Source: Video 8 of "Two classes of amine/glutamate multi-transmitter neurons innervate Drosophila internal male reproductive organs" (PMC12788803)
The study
The authors map the motor neurons that supply the seminal vesicles, accessory glands and ejaculatory duct of the male fly, identify their transmitters and receptors, and test their role in fertility. They also film muscle activity in the reproductive organs, including the testes, which are wrapped in smooth muscle described as having no nerve supply.

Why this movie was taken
It is one of a set of calcium movies covering different organs of the tract. The flies carry MHC-GCAMP8m, a calcium sensor expressed in muscle under the myosin heavy chain promoter; signal is brighter when calcium rises. The caption says the organ is a testis; the frames have no label to confirm this. Single greyscale panel, 320 by 248 pixels. No stimulus is mentioned for this movie. The file has 804 frames, only about 269 distinct, so many are repeats. Frame interval, duration and scale are not given.

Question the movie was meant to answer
What calcium activity and movement, if any, occur in the muscle of this organ, and how are they arranged in space and time?

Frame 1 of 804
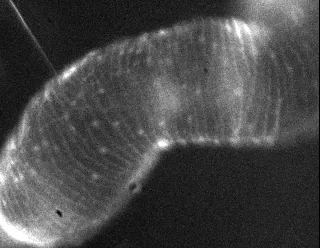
The caption calls this organ a testis, but it is probably an accessory gland. Video 7 of the same paper, captioned as an accessory gland, is a wider view of the same recording, and there this tube resembles the hooped lobes that meet the seminal vesicles, not the coiled tube with lengthwise texture that is probably a testis. Its attachment lies outside the field, so the identity stays open. An accessory gland stores secreted seminal proteins in its lumen (PMC1462989); a testis is wrapped in multinucleate smooth-like muscle (PMC4725342). In either, the sheath's fine parallel fibres run mostly around the tube, so shortening them should squeeze the lumen.

In muscle generally, a calcium rise lets myosin pull on actin. Rhythm could be myogenic, spread by coupling or stretch; if this is a gland, nerves may also reach it. MHC-GCAMP8m can show whether fibres fire singly, in groups or as waves, and whether movement follows.

At the start, neighbouring hoops beyond the bend are brighter than those around them, most strongly at the outer curve, suggesting a local calcium rise. The rounded end and the inner corner of the bend are also bright, but there the sheath is seen edge-on or folded, which adds signal without more calcium. One frame cannot separate activity from uneven expression or thickness.

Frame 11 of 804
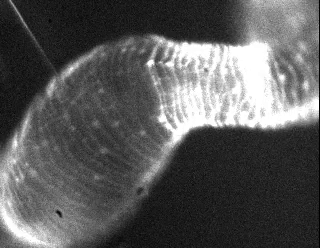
The muscle sheath fires and contracts as a regional group. Calcium rises first around the hoops that were already brighter, supporting the reading that they were becoming active, then recruits neighbouring fibres back to the bend. Much of the MHC-GCAMP8m increase precedes the main narrowing, as expected if calcium activates myosin, and it is too early to be just fibres packing together. The active segment then tightens by about a third in width, while its brightest fibres saturate the signal, hiding any further calcium rise.

Recruitment stops at a sharp border between adjacent hoops at the bend, and the rounded-end muscle stays dim. That border holds while the active segment keeps squeezing. Fibres may be well coupled within the group but poorly across this border, or those beyond may be refractory or less excitable. The quiet wall bulges at the inner bend, so the squeeze probably displaces contents toward the rounded end, although the lumen itself is not visible.

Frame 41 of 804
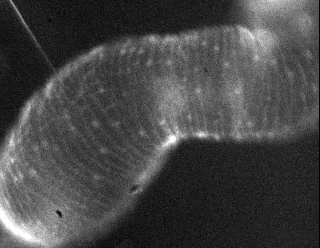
The active muscle now clears its calcium and then relaxes, and the two steps separate in time. MHC-GCAMP8m falls steeply by frame 16, yet the segment is still tightly squeezed at frame 21. Most re-widening comes between frames 21 and 31 and then levels off, leaving the tube over a quarter wider than at frame 11. Calcium is probably pumped back into stores and out of the fibres, with myosin force decaying afterwards.

Recruitment and recovery are both uneven. The farthest hoops join only at frames 13–17, so activity also spread away from the bend. Hoops beside the border stay bright longer than those mid-segment, fitting their later recruitment, and the outer-curve patch also lingers. The rounded-end muscle never fires, so this was a confined contraction, not a wave along the whole visible tube. As the segment widens, the step at the bend smooths out, probably because displaced contents return and stretch the relaxed hoops.

By frames 36–41 a faint, diffuse band appears mid-segment. It may be a new local calcium rise, perhaps in the out-of-focus far wall, but there is no squeeze yet.

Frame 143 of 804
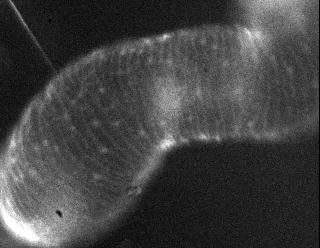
The segment that contracted now rests: its sheath holds an open, nearly constant width with low MHC-GCAMP8m for over three times as long as the squeeze and relaxation took. The inner corner softens and shifts slightly toward the rounded end, so some residual tension may still be easing.

Rest is not complete silence. A small spot lights up on the outer curve at frame 75, and at frame 109 a brighter one appears in a different place, with a short streak running inward from the edge. Each fades, recruits no neighbouring hoops and causes no squeeze. These are probably brief calcium releases confined to part of one or a few fibres, which suggests that a local rise alone does not trigger the group.

The mid-segment band noted at frames 36–41 flickers repeatedly, varying by about 5%, so it probably reports weak calcium rises in out-of-focus hoops; none starts a second cycle. The diffuse patch beside the bend varies by under 1%, which fits thickness or out-of-focus wall better than a calcium transient.

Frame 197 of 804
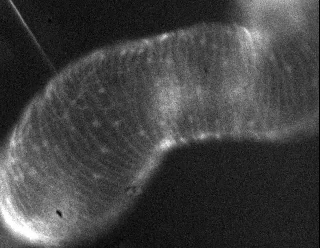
The resting sheath can activate a single muscle fibre without recruiting the group. At frame 161 one hoop in the previously contracting segment lights along nearly its whole visible length while its neighbours stay dim, and by frame 170 it is almost dark again. This whole-fibre calcium transient suggests that coupling between neighbours is too weak for one fibre to set off the regional squeeze, which may need several fibres together or another trigger.

The fibre's brightest point sits on a spot visible beforehand, which lingers faintly afterwards. It is probably a nucleus or the thicker cytoplasm around it, with slower calcium clearance.

At frame 179 a different hoop brightens at the inner wall, with a faint streak partway across. A small patch also appears on the outer curve of the rounded-end side, so that muscle is not wholly silent. Both fade without a regional contraction. By frame 197 a diffuse band near the segment's far end is slightly brighter, but activation there is uncertain.

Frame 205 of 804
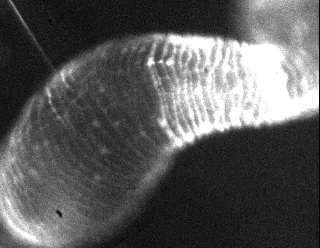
The same muscle group fires again after its long rest, and this time the direction of spread is visible. By frame 200 MHC-GCAMP8m has risen in hoops at the far end, most strongly at the outer curve, and the wall there is beginning to pinch. By frame 204 calcium has spread back to the bend, and the far half of the segment is about a quarter narrower while the part near the bend has narrowed by only about a tenth, matching recruitment order. This is a short wave toward the rounded end, led from the far end, so the faint rise there at frame 197 may have been its start.

The wave again stops sharply at the bend, which argues for a lasting difference in coupling or excitability rather than chance refractoriness. The quiet wall at the inner bend bulges again, consistent with displaced contents.

Beyond the border, two separate fibres on the outer curve light up along part of their length without recruiting neighbours. Stretch from the displaced contents may have triggered them, but similar isolated events occurred at rest.

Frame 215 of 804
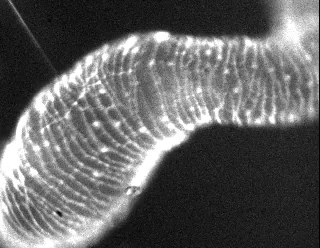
The rounded-end muscle now fires too, so the contraction becomes a two-stage squeeze. By frame 208, MHC-GCAMP8m has risen in nearly all its hoops, from a dim state at frame 205. The calcium stays high as the wall ripples and narrows by roughly a tenth, flattening the bulge at the inner bend.

The border is therefore a conditional barrier, and my reading that it fixes where the wave stops was too strong. How activation crossed is unclear, because recruitment was too fast to follow. A strip just beyond the border stays dimmer, so the signal may not have spread evenly across it. The two outer-curve fibres lit earlier may have been the starting point, perhaps triggered by stretch.

Meanwhile the first segment clears its calcium, starting at its far end, where the wave began. The tube widens slightly there but remains tight near the bend. The rounded end could now be pushing contents back, though the lumen is not visible.

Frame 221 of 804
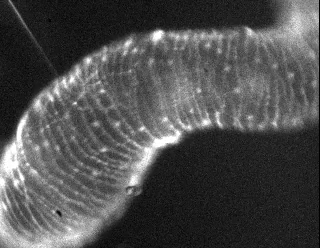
Both muscle groups are now clearing calcium, but their mechanics are out of step. The first segment relaxes, widening by about an eighth while its hoops dim further. The rounded-end muscle loses much of its MHC-GCAMP8m signal, yet stays tight: its wall at the inner bend draws in slightly more, leaving a small step where the quiet wall had bulged earlier. This repeats the lag seen in the first cycle, so force outlasting calcium seems to be a property of both groups.

With one side still squeezed as the other opens, contents probably move back from the rounded end and help stretch the relaxing hoops. Such to-and-fro flow would favour mixing over one-way transport, although the lumen is still not visible.

Thin strands crossing several rounded-end hoops also fade with the fibres, suggesting that they are muscle processes. They might help couple neighbouring hoops, but their connections cannot be resolved here.

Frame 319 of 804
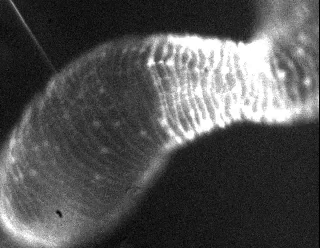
The first segment fires a third time, after both groups have cleared their calcium and rested. MHC-GCAMP8m is already low by frame 237, the small step at the inner bend smooths out as the rounded-end muscle relaxes, and the first segment stays open through frame 303. At frame 313 a few neighbouring hoops near the far junction light along most of their visible length. By frame 317 mid-segment hoops have joined, and by frame 319 activation reaches the border and the fibres saturate. This wave therefore begins within the segment, and a few whole fibres firing together may have been enough to recruit the group. The tube has narrowed by about a quarter in the far half but hardly at all beside the bend, matching recruitment order. Hoops at the extreme far end remain dimmer, so they are probably joining late.

The pause is shorter than the one before the second squeeze, so the muscle is recurrently active but not strictly periodic, as a myogenic pacemaker with variable threshold might be.

Activation stops at the bend once more and the rounded end stays dim, supporting a conditional barrier. Short strands crossing the last active hoops brighten with them and end at the border, so links between fibres may be sparse there.

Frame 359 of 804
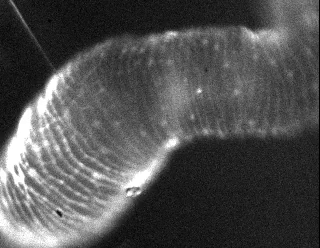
The rounded-end muscle fires on its own, showing that it does not need a simultaneous squeeze next door. The first segment has already cleared its calcium and reopened when MHC-GCAMP8m rises sharply by frame 359 in rounded-end hoops, strongest at the outer curve. A broad strip next to the border stays dim, so activation probably began within the rounded end rather than crossing directly. A local pacemaker or a delayed response to stretch could explain it. Narrowing is not yet clear, as expected if calcium leads force.

Before this, the third squeeze finishes like the first. The extreme far-end hoops brighten late, by frame 326, so the wave also spread away from the bend. Calcium drops by frame 332 while the segment is still tight, and its far half widens by about a third by frame 339. Hoops beside the inner bend again clear late.

While the quiet rounded end bulged, one short stretch of fibre on its outer curve lit at about frames 327–335 and recruited no neighbours. Stretch may have excited it, but the group did not follow at once.

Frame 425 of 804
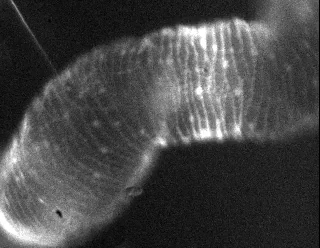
The rounded-end group completes its own contraction, then the first segment fires separately. By frame 370 calcium has advanced from the rounded end through the previously dim strip, so this wave runs toward the bend, and it halts at the same border. That border can therefore block activation from either side. The saturated fibres reveal side branches linking neighbouring hoops into a lattice, a plausible route for spread within the group.

As this end narrows by roughly a quarter, the quiet first segment widens by about a fifth, the clearest sign yet that displaced contents move across the bend. Calcium drops by frame 381, before most of the re-widening, but the rounded end reopens only partly and the first segment stays distended.

By frame 425 hoops in mid-segment are active, although tightening has barely begun, while those at the far end remain dim. The starting site evidently varies. Sustained stretch may have primed this firing, but the long delay argues against an immediate stretch trigger.

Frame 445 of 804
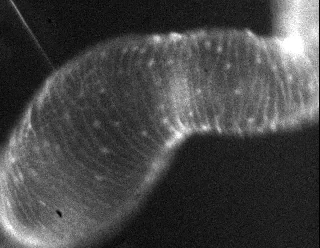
The first segment completes a wave that starts mid-segment and spreads both ways. By frame 428 MHC-GCAMP8m has risen back to the usual sharp border and into the far-end hoops, the farthest of which brighten by frame 432. Thin lengthwise strands crossing these newly recruited hoops light with them, supporting lattice links as a route for spread.

The segment tightens by nearly a third, and calcium clears roughly in order of recruitment: mid-segment first, the far end and inner bend later. Width barely changes until frame 442, then much of it returns by frame 445, so force again outlasts calcium.

Beyond the far end, the adjoining out-of-focus tissue brightens progressively and stays bright as the segment dims. It is probably the next stretch of tube, so the wave seems to continue away from the bend.

The rounded-end muscle stays dim while its walls bulge outward beside the bend, consistent with contents arriving. That stretch has not triggered it so far.

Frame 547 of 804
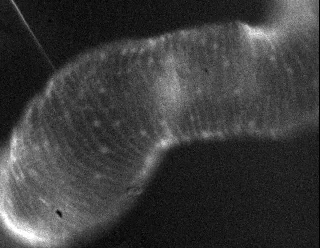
The first segment returns to rest after its contraction, and the muscle stays below the threshold for another squeeze. The adjoining out-of-focus tissue loses most of its extra MHC-GCAMP8m signal by frame 462, supporting a calcium transient there. The segment reopens by nearly a tenth in its far half, while the bulge of the rounded end at the inner bend recedes, as expected if displaced contents flow back. That stretch never triggered the rounded-end group.

Small activations continue. At frame 496 several spots on the outer curve and a diffuse mid-segment band brighten together, then largely fade by frame 513 without a squeeze. Even a few partly active fibres may therefore be insufficient to recruit the group. At frame 530 a rounded-end spot lights at the outer wall; the wall is slightly notched there at frame 547, possibly a very local contraction.

By frame 547 the outer wall at the far junction is brighter, but neighbouring hoops remain dim, so a new wave is not established.

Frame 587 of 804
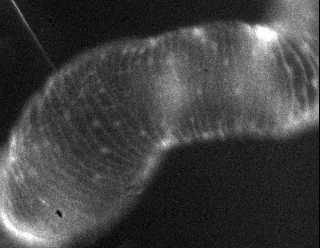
The first segment starts to fire again from its far end, after a further rest in which small activations failed to spread. The outer-wall brightening at frame 547 subsides by frame 560, so it was not the start of this wave. At frame 574 one hoop near mid-segment lights at the inner wall, with a thin streak partway across. It lies where a hoop lit alone at frame 179, so probably the same fibre is repeatedly excitable. It is fading by frame 580 and recruits no neighbours, again showing that a partly active fibre is not enough.

By frame 587 MHC-GCAMP8m has risen sharply at the far junction, saturating the outer wall and spreading to the inner wall. Several far hoops stand out individually with dark gaps between them, so recruitment may still be patchy. The diffuse glow beside them is probably active out-of-focus wall. This start lies well away from the fibre lit at frame 574, making that fibre an unlikely trigger.

Clear narrowing has not begun, consistent with calcium leading force. Most hoops toward the bend and the rounded-end muscle remain quiet, apart from an outer-curve patch mid-segment.

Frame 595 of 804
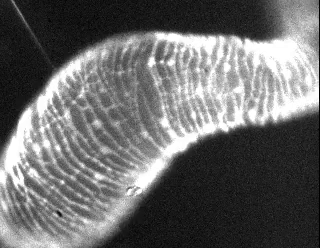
The far-end start becomes a wave that runs toward the bend, and the rounded-end group then fires too, so nearly the whole visible sheath is active. MHC-GCAMP8m rises in a block of far hoops by frame 588 and reaches the hoops beside the bend by frame 592, while the rounded end is still mostly dim. By frame 595 almost all rounded-end hoops are lit.

A strip just beyond the border stays dimmer, and a small outer-curve patch well past it brightens first, at frame 592. Activation may therefore have begun there, perhaps through stretch, rather than crossing the border evenly, although recruitment is too fast to follow. Both two-stage firings seen so far followed waves led from the far end, so direction may matter.

The first segment has narrowed by about a quarter at its far end and less toward the bend, matching recruitment order. The rounded end is not yet squeezing: its inner wall bulges outward, consistent with contents arriving as its own calcium rises.

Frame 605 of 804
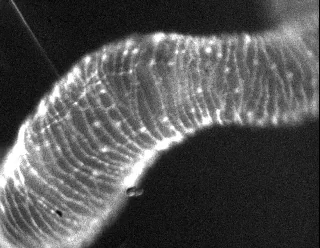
The two halves of the sheath exchange roles: the first segment reopens as the rounded end squeezes, repeating the earlier two-stage cycle. MHC-GCAMP8m falls first in the far hoops, where this wave began, and the tube there is already widening by frame 600. By frame 605 it is about a third wider at the far junction but hardly changed toward the bend, where the inner-wall hoops remain bright. Recovery therefore follows recruitment order, although here calcium clearance and widening are too close together to show the usual lag.

The rounded-end muscle narrows by roughly a tenth, flattening its inner bulge, while its own calcium begins to fall. Its force probably pushes contents back and helps stretch the relaxing far hoops.

Side branches on the outer curve stand out at frame 600, and hoops close to the border have joined in. The remaining dim strip resembles an unusually wide gap between hoops. Sparse muscle there, rather than only unresponsive fibres, may help explain the conditional barrier.

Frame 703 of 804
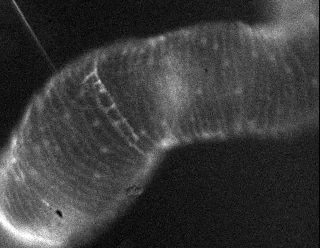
Both muscle groups finish their two-stage squeeze and return to rest. MHC-GCAMP8m has fallen across the sheath by frame 621, but the first segment keeps widening until about frame 654, ending roughly a quarter wider than at frame 605. Relaxation again trails calcium clearance.

Two small activations break the rest. At frame 670 one fibre lights at the far junction's outer wall and is almost dark by frame 687. At frame 703 two neighbouring rounded-end hoops near the border light together along with the short rungs joining them, while adjacent hoops stay dim and no squeeze is visible. This isolated ladder is probably one branched muscle cell, or a tightly coupled pair. I earlier read side branches as links between fibres; some may instead be branches within one cell, so group firing would need additional coupling between cells.

The mid-segment band still flickers by about 5% without a squeeze, while the patch beside the bend stays steady, so weak calcium rises in out-of-focus hoops probably continue throughout the rest.

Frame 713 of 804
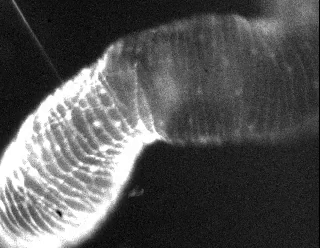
The rounded-end group fires on its own again, this time from the border toward the rounded tip, opposite to its earlier solo wave. By frame 708, MHC-GCAMP8m is very high in the hoops near the border and their connecting rungs, while the tip and its inner wall lag; by frame 713 they have joined. The starting site therefore varies in this group too.

The ladder I called isolated at frame 703 was probably the first visible part of this firing. One branched cell may be able to trigger the group when its neighbours are ready, though an unseen starter is possible.

The squeeze follows recruitment: the tube narrows by about a quarter near the border, then the inner wall draws in toward the tip. The quiet first segment widens by over a tenth, again suggesting that contents cross the bend without immediately triggering it. Only a few thin active fibres, meeting at the inner corner, span the wide gap at the border, supporting sparse muscle as one reason activation stops there.

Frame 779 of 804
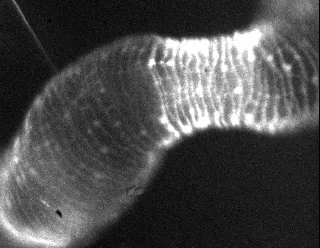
The rounded-end muscle relaxes and, after a rest, the first segment fires its own squeeze. MHC-GCAMP8m drops first near the border, where that wave began, while the tip is still bright at frame 724, so clearance again follows recruitment order. The tube is only partly reopened there and keeps widening as calcium falls.

At frame 751 a small patch lights near the far junction's outer wall, together with a faint diffuse band across the tube, and fades by frame 768 without recruiting neighbours. At frame 773 two outer-curve patches mid-segment light together; by frame 775 a block of mid-segment hoops is active, and by frame 779 activation reaches the border. This wave therefore starts mid-segment and spreads both ways, with the dimmer far-end hoops probably joining last. The segment is about a fifth narrower.

The border holds again: short rungs end at the last lit hoop, and the rounded end stays dim, bulging slightly. After both solo rounded-end firings, the first segment fired roughly 60–70 frames later. Stretch-primed excitability could explain this, but two examples could be coincidence.

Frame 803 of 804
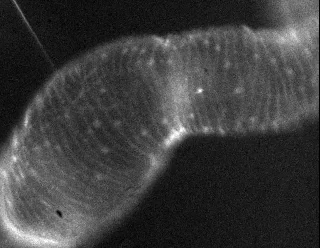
The first segment completes its squeeze, with the late part of the wave travelling away from the bend. The dim far-end hoops join late: their MHC-GCAMP8m rises between frames 783 and 787, as the hoops toward the bend already dim. The pinch on the outer wall shifts past the far junction with them, so calcium and force move together. If the rounded end is the organ's blind tip, as it appears to be in the wider view of Video 7, this direction would favour export.

Clearance follows recruitment order. Mid-segment remains tight at frame 787 despite losing much of its calcium signal, then widens by over a quarter by frame 803. One spot there stays bright, possibly slow clearance around a nucleus.

The rounded end never fires, so the border holds to the end of the movie. Overall, this sheath works as two recurrently active, partly independent muscle groups with shifting starting sites. That fits a myogenic system with several possible pacemaker sites, although the movie itself cannot exclude neural or hormonal input, and an accessory gland would probably have a nerve supply.

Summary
The caption calls the organ a testis, but it is probably an accessory gland: Video 7 of the same paper, captioned as an accessory gland, is a wider view of the same recording. The organ is a tube wrapped in hoop-like muscle fibres joined by short side branches. A calcium rise, reported by MHC-GCAMP8m, recruits neighbouring hoops, and the tube narrows by up to about a third. Calcium usually clears before the tube re-widens, so force outlasts calcium.

Two muscle groups meet at a border at the bend. The segment beyond the bend fired six times, around frames 1–31, 199–221, 313–339, 425–445, 587–605 and 773–803. The rounded-end group fired four times: following the first segment at frames 208–221 and 595–621, and alone at 359–381 and 703–724. Starting sites and wave directions varied. When one group squeezed, the other often bulged or widened, probably because contents crossed the bend. Between squeezes, single fibres or small patches lit without recruiting the rest. Such activity could be myogenic; in the bug Rhodnius, accessory glands cut off from the nervous system contract spontaneously, while testes barely do (PMC10146185). This movie does not test it.

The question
The movie answers this partly. It clearly shows recurrent calcium waves with matching contractions, organised into two regional groups. Frame 205 shows the first segment active up to a sharp border; frames 425 and 773–775 show mid-segment starts; frame 595 shows both groups active; frames 359–370 and 708–713 show solo rounded-end waves in opposite directions. Activity is irregular: first-segment firings are roughly 110–195 frames apart. Frames 161 and 670 show single-fibre events without a squeeze. In Video 7 a neighbouring hooped lobe fires 14 times over about the same period, so the organs do not share one rhythm.

Real rates and speeds are unknown because the frame interval and scale are missing and many frames repeat. The movie does not show the lumen, net transport or the trigger. The organ's attachment lies outside both views, so its identity is likely but not proven.

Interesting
1. A conditional border. Waves stopped at the same hoops from either side, where frame 595 shows a wide gap with few fibres. Sparse muscle or weak coupling could divide the organ into compartments. The border is well supported; its cause is not. Staining actin and gap-junction innexins, then knocking innexins down in muscle, would test it.

2. Possible mechanical coupling. The quiet group bulged as its neighbour squeezed. Both first-segment waves led from the far end were followed by the rounded end; the four that began within the segment stopped at the border. Wave direction or stretch might trigger firing, but delays varied and some bulges triggered nothing, so confidence is low. Local inflation, or knockdown of stretch channels such as Piezo, could test it while tracked luminal beads reveal whether flow mixes or transports.

3. A recruitment threshold. Isolated fibres usually stayed isolated, one probably firing alone at both frames 179 and 574, yet a few hoops at frame 313 and the ladder at frame 703 preceded group waves. Readiness may depend on how many fibres fire and on time since the last squeeze. Confidence is moderate for the threshold, low for its cause. Optogenetically activating one or several fibres at different delays would test it.

